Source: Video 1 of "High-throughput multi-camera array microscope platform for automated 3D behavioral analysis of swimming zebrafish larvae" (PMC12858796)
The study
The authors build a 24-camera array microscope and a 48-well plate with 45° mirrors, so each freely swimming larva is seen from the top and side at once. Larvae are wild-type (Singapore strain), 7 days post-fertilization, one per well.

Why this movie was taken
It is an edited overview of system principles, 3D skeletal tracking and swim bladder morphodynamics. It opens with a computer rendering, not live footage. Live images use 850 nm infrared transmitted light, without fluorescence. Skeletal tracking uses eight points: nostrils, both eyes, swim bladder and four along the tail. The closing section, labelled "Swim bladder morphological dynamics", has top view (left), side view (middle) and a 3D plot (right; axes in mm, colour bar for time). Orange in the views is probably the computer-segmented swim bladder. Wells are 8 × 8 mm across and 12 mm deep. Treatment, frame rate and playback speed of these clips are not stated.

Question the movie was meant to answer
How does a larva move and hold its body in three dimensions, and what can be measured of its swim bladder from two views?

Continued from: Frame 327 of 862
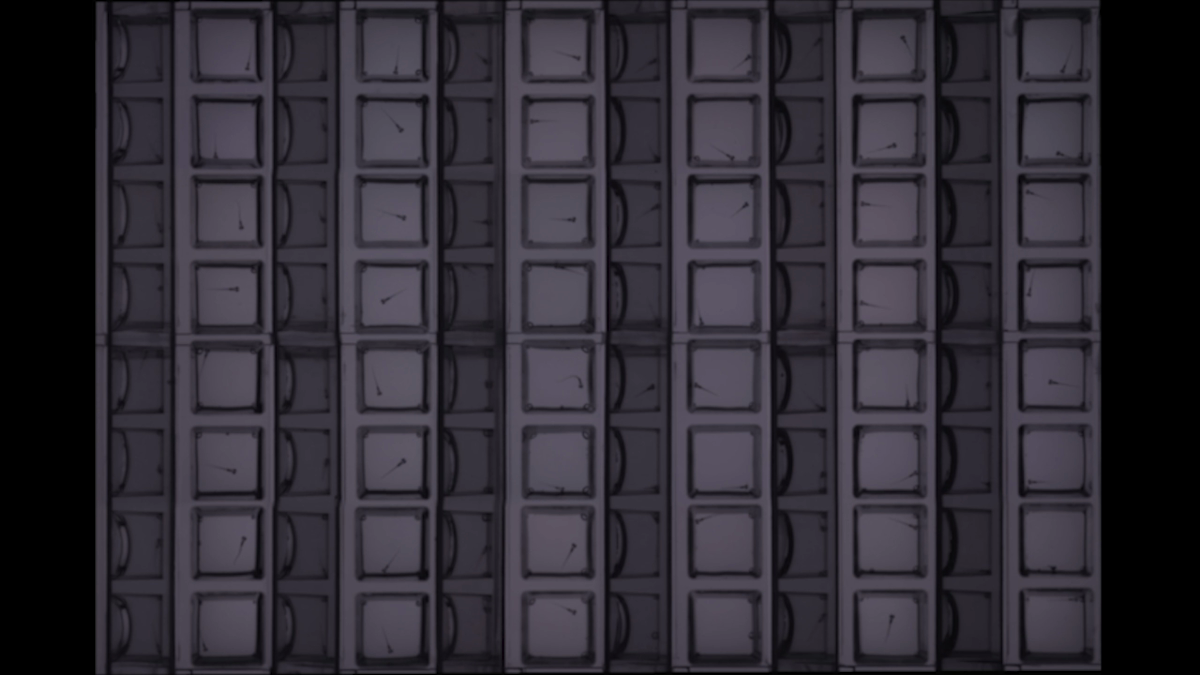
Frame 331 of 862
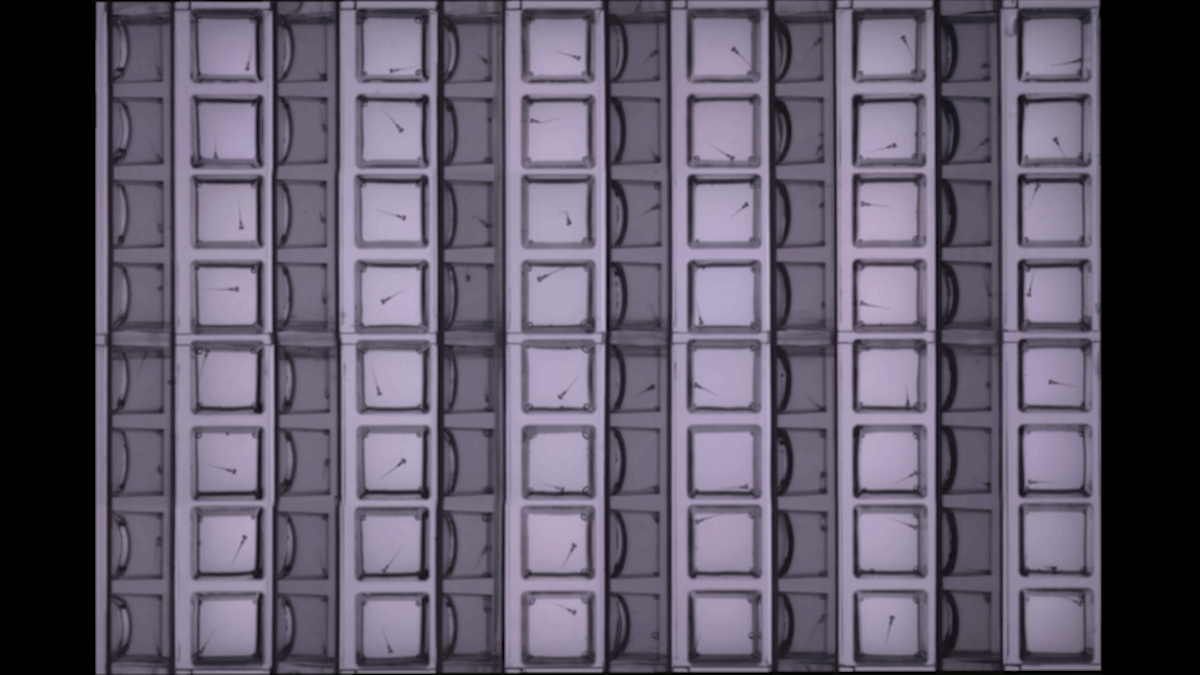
About ten of the 48 larvae reorient or move, while most of the plate keeps its position and posture, the pattern expected if each fish swims in separate bouts with pauses between. The larva hooked earlier straightens with its head shifted and a new heading, roughly toward the side where its tail had curled. This strengthens the reading of a turn: contraction on one side bends the trunk, then the tail unbends against the water and swings and pushes the body round.

Later, a larva two wells away in the same column goes from straight to sharply bent with its head almost in place, probably the opening phase of its own turn. Others leave a wall or swing to a new heading. Because most neighbours stay still, a shared startle is unlikely; spontaneous, independent bouts fit better.

Most moves are already complete from one frame to the next, so tail beats are not resolved here and escapes cannot be excluded for individual fish.

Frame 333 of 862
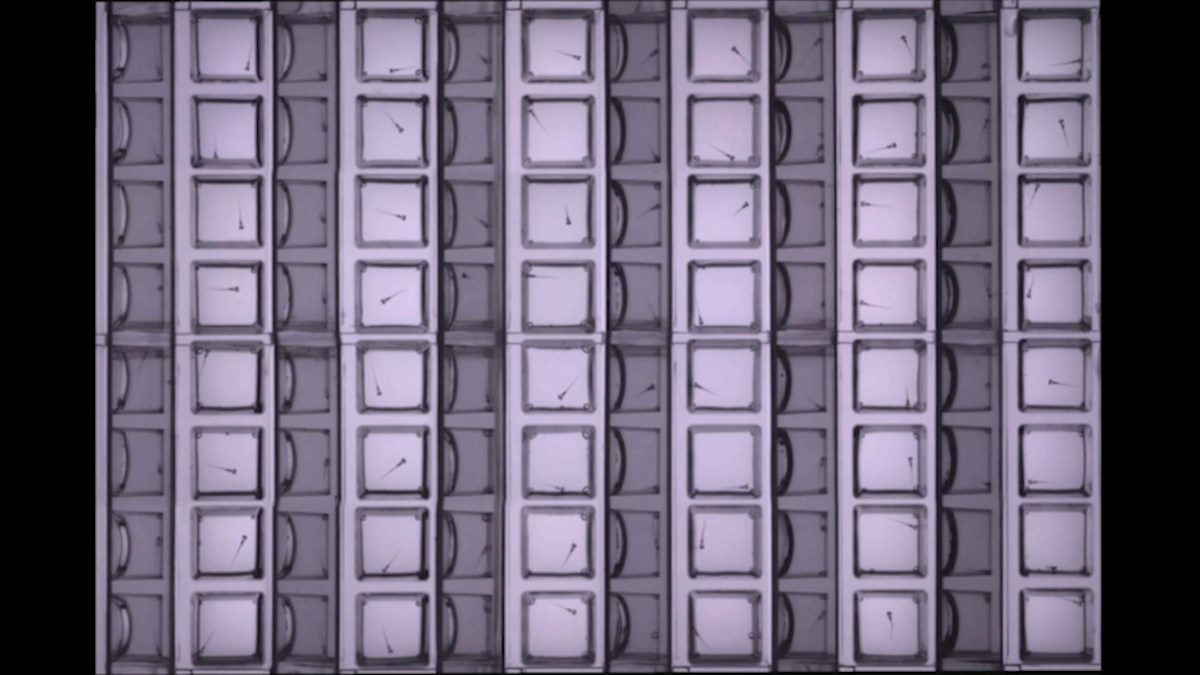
Different larvae are now making their own bouts, and these are mostly turns with short advances. The larva caught sharply bent earlier has straightened with its head almost in place, so its one-sided contraction has relaxed or been answered by the opposite side. The bend produced little forward travel, which fits a turn better than a propulsive swim.

Elsewhere one larva, previously lying beside a wall, swings through roughly a right angle and shifts its head by about a third of the well. Another turns away from a corner, and a third advances until its head meets a wall. Such turns probably come from hindbrain reticulospinal neurons biasing the swimming circuit toward one side, although touch or water flow near walls could also contribute. Most other larvae hold position, again arguing against a shared startle.

The larva that reached the wall now shows a short tail in its mirror image, where it had appeared almost as a dot, so its pitch or heading has changed.

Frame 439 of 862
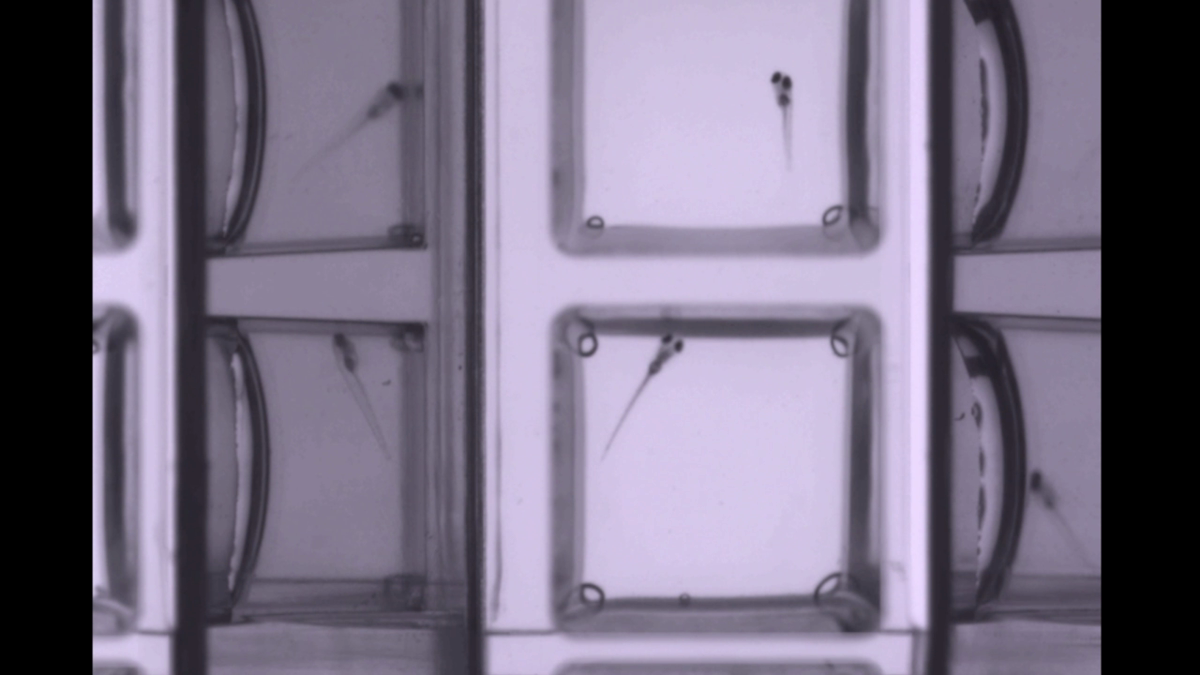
At the closer view, each larva's paired eyes resolve, with a dark spot just behind them that is probably the gas-filled swim bladder. The larvae keep turning in separate bouts. In the lower of the two central wells, one larva leaves a corner with its tail strongly curved and moves along the wall with only its tail tip bent. Later it folds its tail into a tight C just clear of that wall, nearly reversing its heading, and ends straight with its head at another wall. Strong one-sided trunk contraction probably drives this reversal, followed by a propulsive stroke, although an escape cannot be separated from a routine turn. The larva in the neighbouring well reverses its heading, then turns again.

That neighbour now looks a third shorter from above than the other, yet the mirror shows its body steeply tilted, by roughly 40°, so it is pitched rather than smaller. If the curved band in the mirror is the water's meniscus, it is nose-down while the other is about 20° nose-up. A dive could explain this; other work also shows nose-down drift during inactivity, which swimming corrects (PMC13678715).

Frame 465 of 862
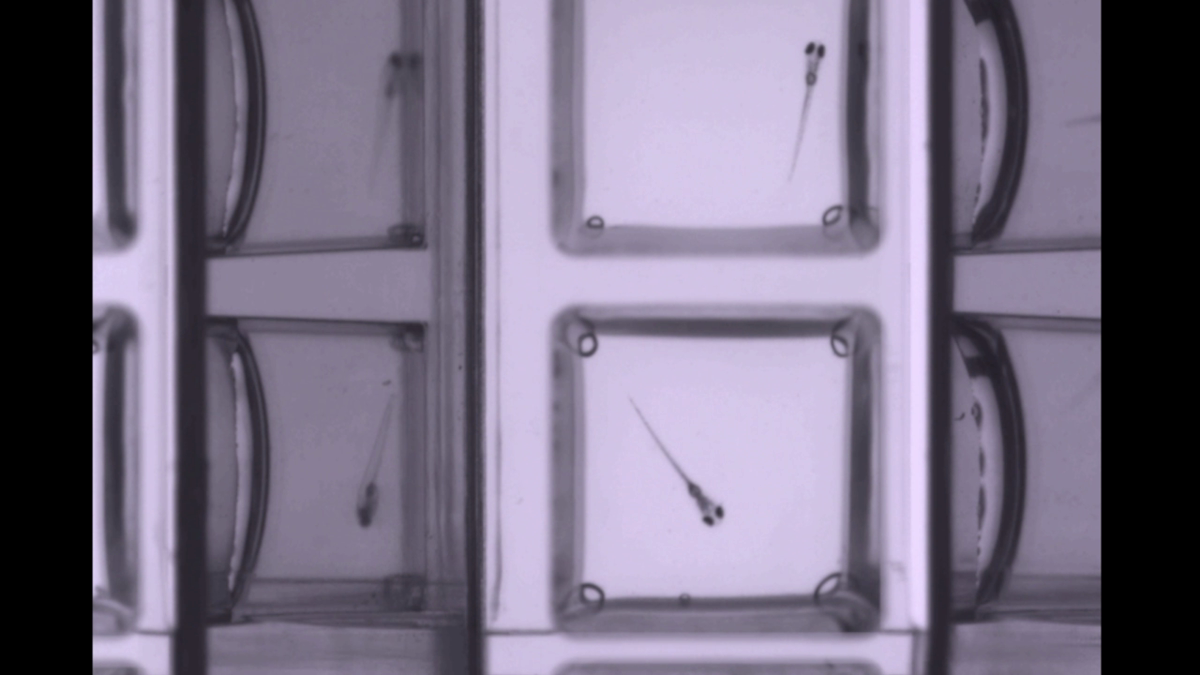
The two central larvae show how swimming and gravity both set pitch. The upper larva goes from steeply tilted to almost vertical: from above its tail vanishes behind its head, while the mirror shows its body along the depth axis, with a wave in its tail. Active tail bending favours a powered dive over passive drift. It then sits less steeply nose-down near the probable well floor before turning to a nearly level posture.

The lower larva turns to a new wall, rising as it does so, and then pauses. Its top view barely changes, but the mirror shows its head sinking at a steady rate by nearly a third of a body length, while its tail tip stays at about the same depth and its nose-up tilt flattens. It also sank during the preceding pause. So bouts lift this fish and pauses lower it, and the steady rate fits passive sinking and nose-down rotation of a front-heavy body whose bladder does not fully balance it. It then swings sharply away, slightly shallower and nose-up again. Otolith-guided control of trunk and fins probably contributes to this recovery, though fin movements are not resolved.

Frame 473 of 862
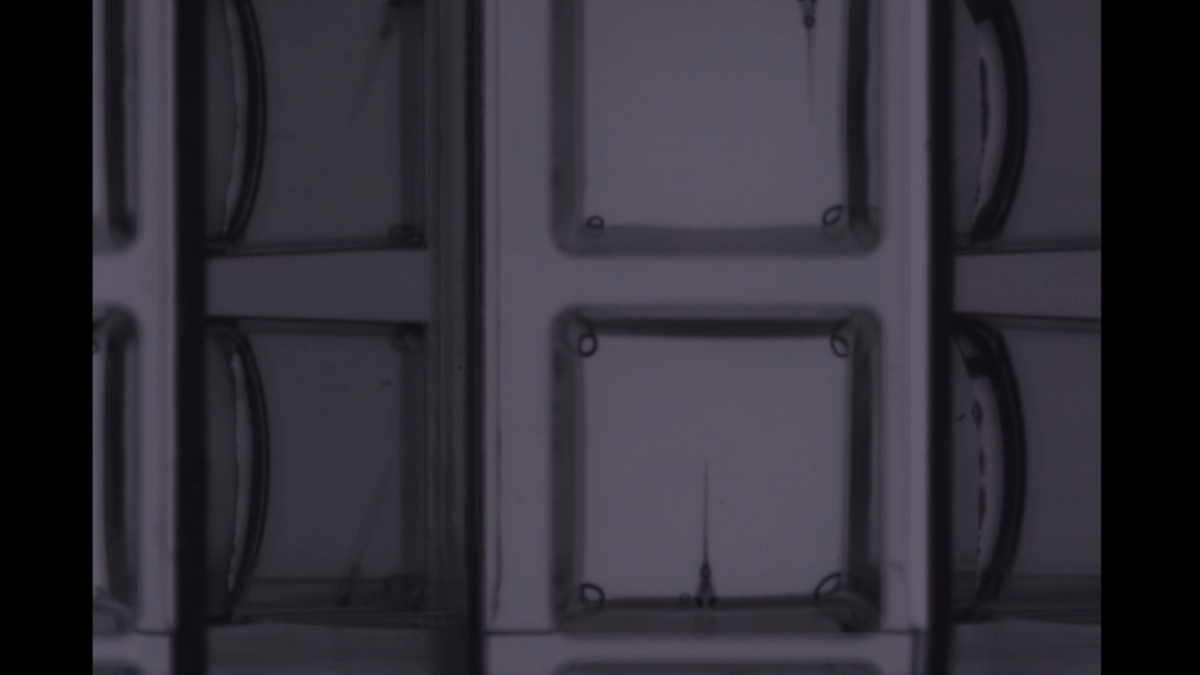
Both larvae complete a short bout and then pause. Each is caught with its tail curved in mid-bout, so trunk contraction powers these moves rather than drift. The lower fish turns by roughly 35°, travels about half a body length and stops straight-bodied with its head at a wall. Its mirror image shows the head nearer the surface and the nose-up tilt increased, so the bout combined turning with a small climb. This supports the earlier reading that swimming counters sinking: in other work, larvae climb by pitching up and swimming along that tilt, with pectoral fins adding lift (PMC6783269). The fins are not resolved here.

The upper larva advances by slightly less than half a body length, carrying its head out of view. It remains nose-down, with its tail somewhat raised, so this was probably a forward swim rather than a full return to level.

Both fish then stay nearly still, fitting quiet trunk muscles between bouts. The darkening is an editing fade, so the fainter bladders do not indicate gas loss.

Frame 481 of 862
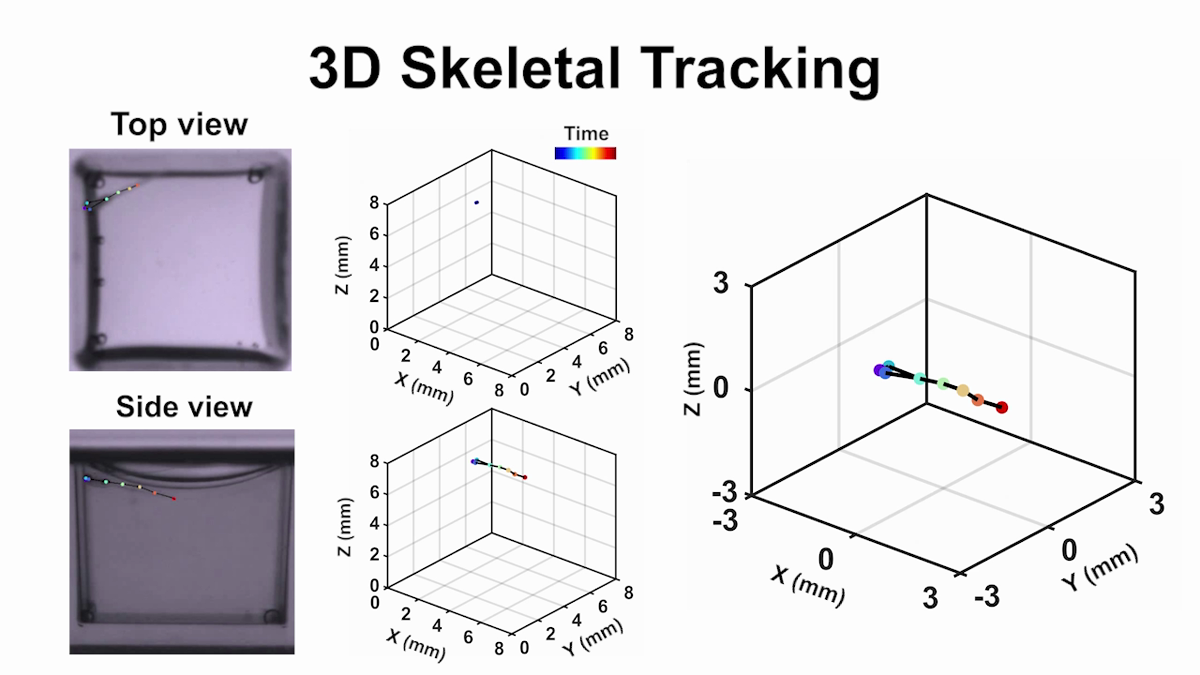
The larva is now a single, newly shown animal, so nothing links its position to the two fish before. It holds itself just under the surface with its head against a wall near a corner. From above its tail is nearly straight, fitting a pause between bouts, but the side view shows a nose-up tilt of roughly 10–15°, with the tail pointing slightly more steeply downward than the head and trunk.

Gas in the bladder probably carries much of its weight, while earlier bouts set this tilt. In other work, 7-day larvae rest near level or slightly nose-up and correct drift by swimming. Being near the surface could allow an air gulp, but no gulp is visible.

The curved water surface here supports reading the earlier mirror band as a meniscus, and so the upper fish as nose-down. The position track holds only one point, so no movement can yet be read; the bladder is a landmark here, not a measured volume.

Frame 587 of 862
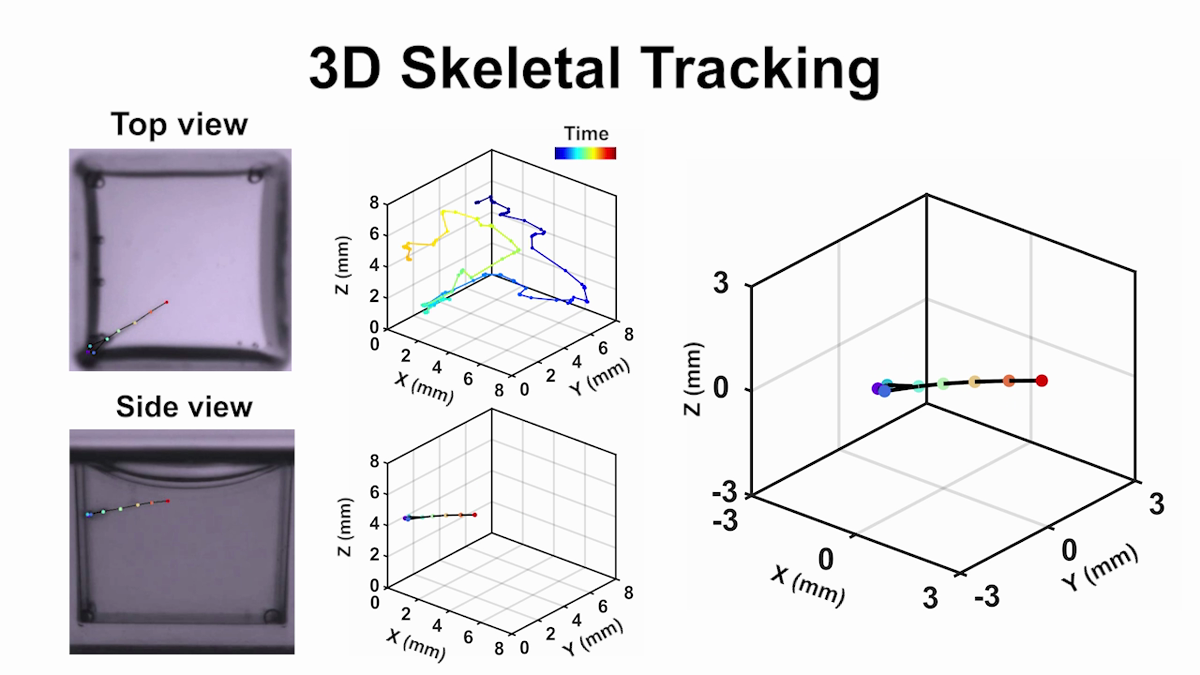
The larva has toured most of its well, diving, working along the floor and climbing again, and its pitch roughly matches these phases. It points about 30° nose-down during the dive and 50–60° at its foot, then flattens unevenly along the floor to close to level. As it climbs it tilts up by about 10° and then about 35°, its track peaks at the surface, and it steps down to mid-depth. During this last descent its head stays over nearly the same spot while its body goes from slightly nose-up to slightly nose-down, so sinking probably contributes.

The tail is caught bent at many moments, including the first turns, the dive and the climb, while long gaps between track points suggest fast bouts. Gas compression over this depth is negligible, so trunk-driven swimming along the tilted body axis probably produced most of the depth changes.

The head lies within about 1 mm of a wall in nearly every image and near a corner in over half, well above chance for position alone. That strengthens the case for wall preference, though walls also simply stop a swimming fish. The water is only about 6 mm deep, so this larva has about one and a half body lengths of vertical range.

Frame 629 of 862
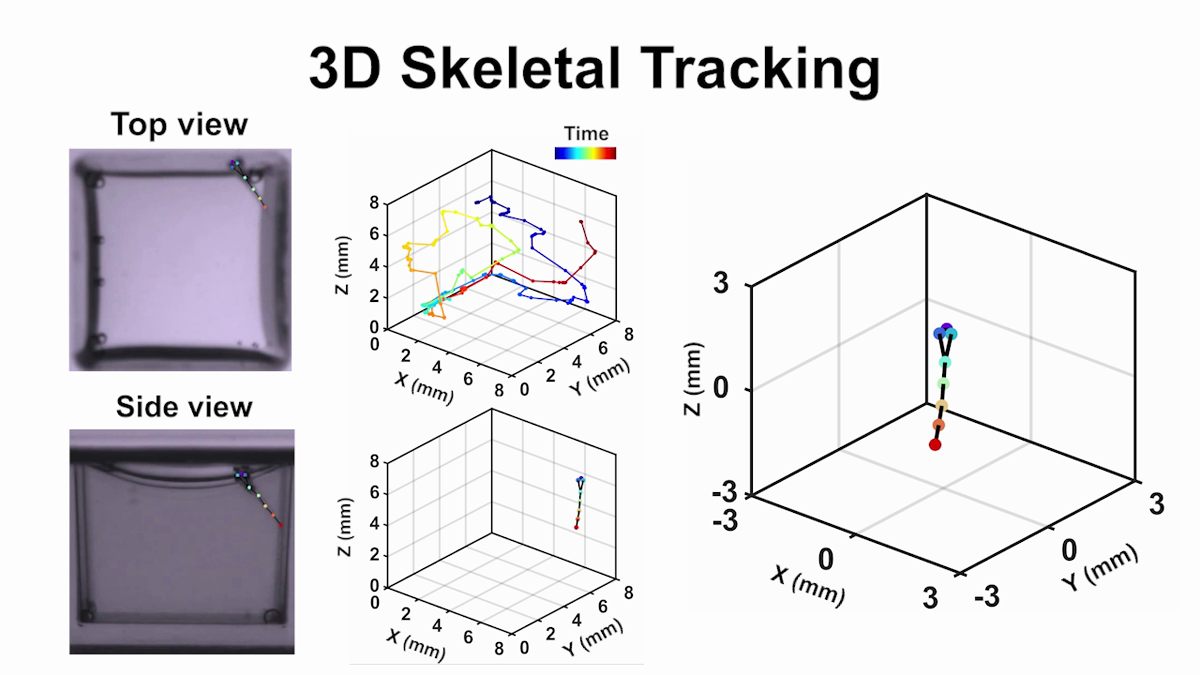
The larva makes a second full depth cycle, and its pitch again matches its direction of travel. It first drops from mid-depth to the floor in very few track points, steepening to roughly 60° nose-down, and its tail is sharply bent near the floor, which supports active swimming over passive sinking. It then works along one wall near the floor, easing to level and then slightly nose-up, before crossing the well with a slight nose-up tilt. Finally it climbs steeply, reaching the surface a little over 40° nose-up with a nearly straight body.

The climb covers most of the water depth in a few widely spaced track points, suggesting strong bouts. In other work, vestibular and cerebellar circuits coordinate trunk movements with the pectoral fins during climbs (PMC6783269); the fins are not resolved here. The bladder only lightens the load, since gas cannot change quickly enough to drive such reversals. The head ends at the meniscus, where a gulp would be possible, but none is visible.

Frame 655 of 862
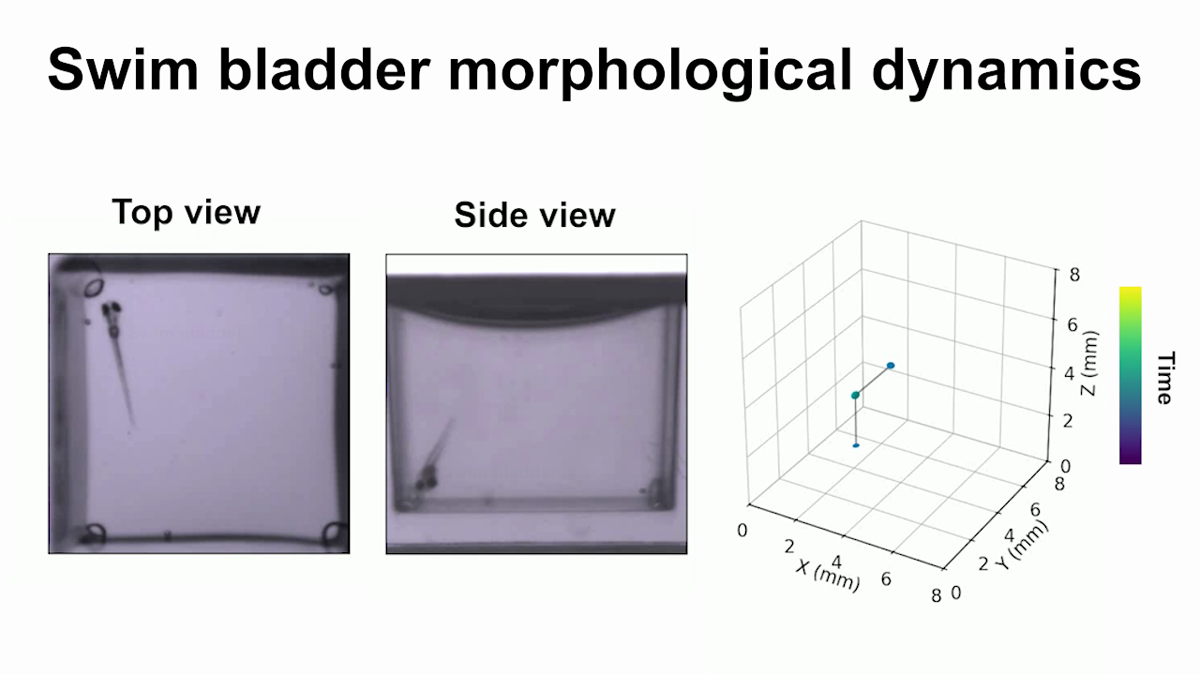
The earlier larva's last image, at the surface, is simply held while its clip fades out, so its stillness there says nothing about rest or a gulp. The new clip, which cannot be linked to that animal, shows a larva nose-down near the floor and close to a corner. Its straight tail fits a pause between bouts, so this tilt could be the end of a dive or the nose-down drift of a front-heavy body.

The side view makes the larva look about 65° nose-down, but this fish lies mostly along that view's line of sight, so its length is foreshortened. Combining both views gives a pitch nearer 30° and a body about 4 mm long.

The bladder is the oval just behind the eyes in the top view, probably dark-edged because its gas refracts light. At this pitch, its length seen from above would be shortened by up to about 13% without any gas loss. No segmented outline is visible yet, and the plot shows one bladder position with its projections on the wall and floor, so no change in shape can be read.

